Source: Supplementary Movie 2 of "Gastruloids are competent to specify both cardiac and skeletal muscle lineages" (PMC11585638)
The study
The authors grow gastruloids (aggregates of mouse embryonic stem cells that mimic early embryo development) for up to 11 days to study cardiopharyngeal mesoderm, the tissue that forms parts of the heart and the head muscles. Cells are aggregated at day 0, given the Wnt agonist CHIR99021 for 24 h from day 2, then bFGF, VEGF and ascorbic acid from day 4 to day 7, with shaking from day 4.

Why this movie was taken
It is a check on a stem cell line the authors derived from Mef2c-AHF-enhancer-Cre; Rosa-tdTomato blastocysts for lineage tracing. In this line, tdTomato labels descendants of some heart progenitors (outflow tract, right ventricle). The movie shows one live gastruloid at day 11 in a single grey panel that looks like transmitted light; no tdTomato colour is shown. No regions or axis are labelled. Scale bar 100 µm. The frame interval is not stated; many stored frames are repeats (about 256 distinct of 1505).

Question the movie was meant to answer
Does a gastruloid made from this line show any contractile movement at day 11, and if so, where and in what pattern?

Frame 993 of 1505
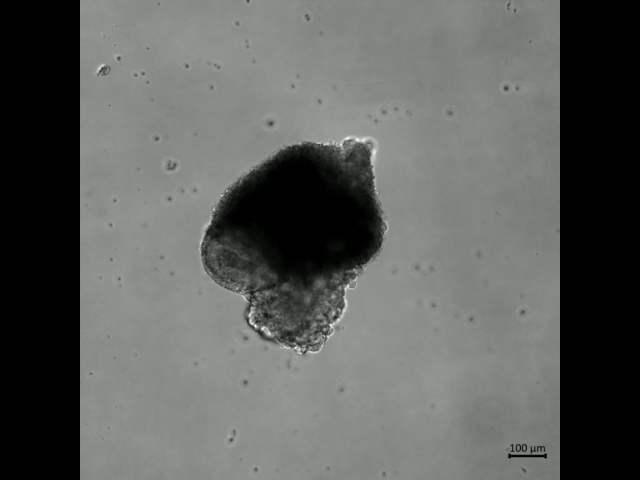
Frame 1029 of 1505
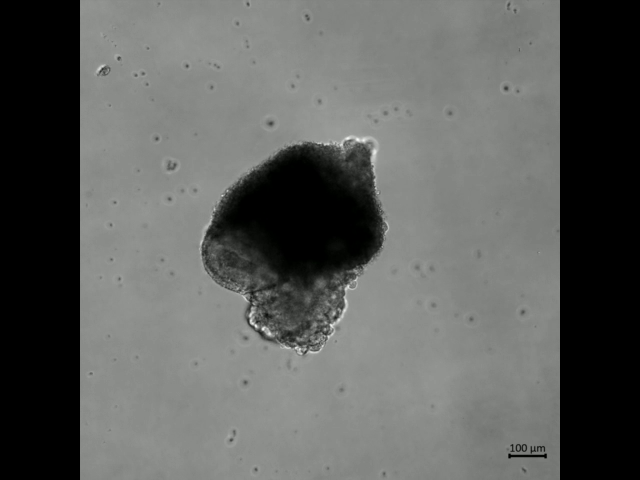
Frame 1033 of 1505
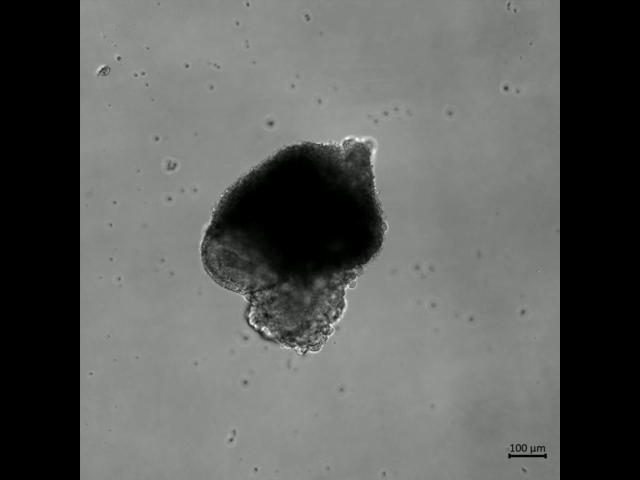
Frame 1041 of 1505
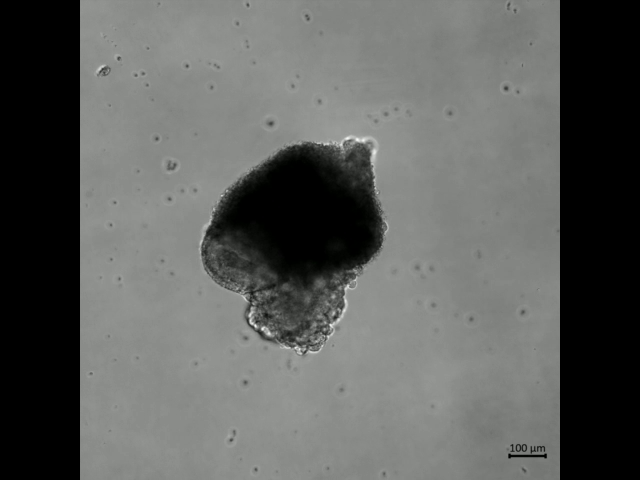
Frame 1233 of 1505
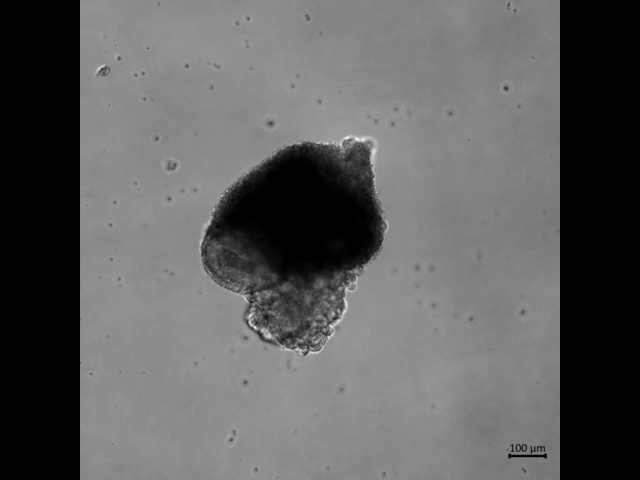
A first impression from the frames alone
The lobe is held displaced two to three times longer than usual, with no gain in amplitude. Seen: the notes record the lobe displaced from about 1063 to 1099, easing partly near 1075, and again from about 1213 to 1243. In both holds the displacement is about 4 µm, no larger than in a single beat, and the second hold ends in an abrupt recoil. Established: fused skeletal twitches usually sum to more force, whereas a long cardiac action potential or an early afterdepolarisation can prolong a contraction without enlarging it. Inference: the unchanged size with longer duration leans toward prolonged excitation or slow calcium removal, not tetanic summation. A mechanical stop could cap the displacement, and several foci firing out of step could also hold it. The hold near 1063 starts only about 18 stored frames after the 1045 beat, so it may begin as a closely coupled extra beat. Nothing in the background predicts this episode.

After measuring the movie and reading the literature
Two long contractions hide rapid repeated activation
In one lab-grown mouse mini-embryo, 2 of 28 contractions look like one long squeeze, but in both the lobe steps back to its early-beat shape while still displaced, so they are best read as short runs of rapid, incompletely relaxed activations.

What cannot be shown first: the movie carries no voltage, calcium or drug data, and each hold has only five or six images, so cause stays untested. It is one gastruloid with two events.

The gastruloid beats by pushing its rough lobe about 4 µm out from the dark body. Of 28 contractions, 2 last about 30 stored frames at half height; the other 26 have median 10.4 and maximum 16.5. Their size and spatial pattern are those of ordinary beats. Debris keeps drifting and stuck debris stays still, so a frozen camera or stage motion did not make them. The observation is confirmed.

The single-long-excitation reading fares less well. An ordinary beat moves from an early to a late lobe shape at nearly the same displacement: 9 of 9 measurable beats do so. In both holds the shape also moves backwards, twice in hold 1 (1075, 1087) and once in hold 2 (1231). After removing rigid motion, the cosines of these steps are -0.74, -0.89 and -0.74. None of 15 ordinary-beat pairs above 0.9 px goes below -0.07, and none of 141 rest pairs reaches the size of these reversals. A separate classifier, correct on 30 of 30 frames, also calls 1075 and 1087 upstroke-like and 1063 relaxing. Hold 1 then relaxes fully at 1099 and contracts again at 1105.

I therefore favour, by inference, a short run of closely coupled beats that do not relax in between. Early afterdepolarisations on a long action potential would look nearly the same. Slow calcium removal alone is unlikely for hold 1, less so for hold 2. Against me: the lobe falls clearly only at 1075 and 1099; hold 2 has one weaker reversal next to a tissue sway; the sideways trace alone was not decisive; the 12-frame cycle is exactly two samples, so the rate may be aliased.

Movie 1, from another line, has two or three long contractions, but only some show two components or a partial return, and one shows no clear return. Long contractions recur; the reversal does not clearly recur.

The passages and figures I read (Figs 1, 4, 5, Supplementary Fig. 1) report beating, not rhythm. Irregular beating with prolonged action potentials is known in mouse stem-cell heart cells mixed with fibroblasts. What is left as new is small: this pattern in a gastruloid. Fast voltage and calcium imaging would decide.

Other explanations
(1) Early afterdepolarisations on one long action potential: fits duration, size and reversals; not separable by shape; about 20% hold 1, 25% hold 2.
(2) One smooth prolonged action potential or slow calcium removal: predicts a steady late shape; reversals in 2 of 2 holds argue against it. About 7% hold 1, 18% hold 2. Ordinary rate-dependence fails too: duration rises weakly with preceding interval (rho 0.40, p 0.045), yet hold 1 follows the shortest interval.
(3) Several foci out of step: body twitches without lobe movement occur at rest (82, 196, 523, 1381), so a second site is plausible; but hold fields match the normal beat, and these twitches give coefficients no lower than -0.13 on the lobe axis with rigid motion removed. About 5-10%.
(4) Skeletal tetanus: same field as the regular beat; the authors say this line has less skeletal potential. Myoblasts do exist in day-11 gastruloids (Fig. 5). Below 5%.
(5) Stalled frames, drift, stage motion: excluded. Below 1%.
(6) Mechanical stop: may cap size, does not explain duration or reversals.

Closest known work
Nearest, opened (passages): PMC4736407, mouse ESC-cardiomyocytes with adult cardiac fibroblasts beat irregularly (interspike CV 40.5% against 9.3%) with prolonged action potentials. Same: mouse ESC heart cells in mixed tissue, irregular rhythm. Differs: electrical recordings, added fibroblasts, no held contraction in the passages read. Left as new: the video-level sign that long contractions of a gastruloid contain shape reversals.
PMC3197640 (opened, passages): human engineered heart tissue by video; hERG-blocking drugs slow relaxation and cause irregular beating; drug-induced, human.
PMC5059139 (opened, passages): variable-duration asynchronous calcium oscillations in mouse cardiac crescent cells before beating; no contraction.
PMC6773847 (opened, passages): low beat-rate variability in human ESC beating clusters (CV 0.020); goes the other way.
PMC12407153, PMC3433449 (abstracts only): afterdepolarisations in a mixed-tissue model and in CPVT iPSC cardiomyocytes. Nine searches found no gastruloid paper on such events.

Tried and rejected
Stalled frames, stage motion, drift. Rate-dependence. A different contracting region. Body twitches or rigid sway as the ripple. Relative sideways motion alone: ordinary beats also drop (to -0.46 px), so not decisive; replaced by the image-axis test with controls. Movie 1 as clean replication: not obtained. First registration run diverged and was rewritten.

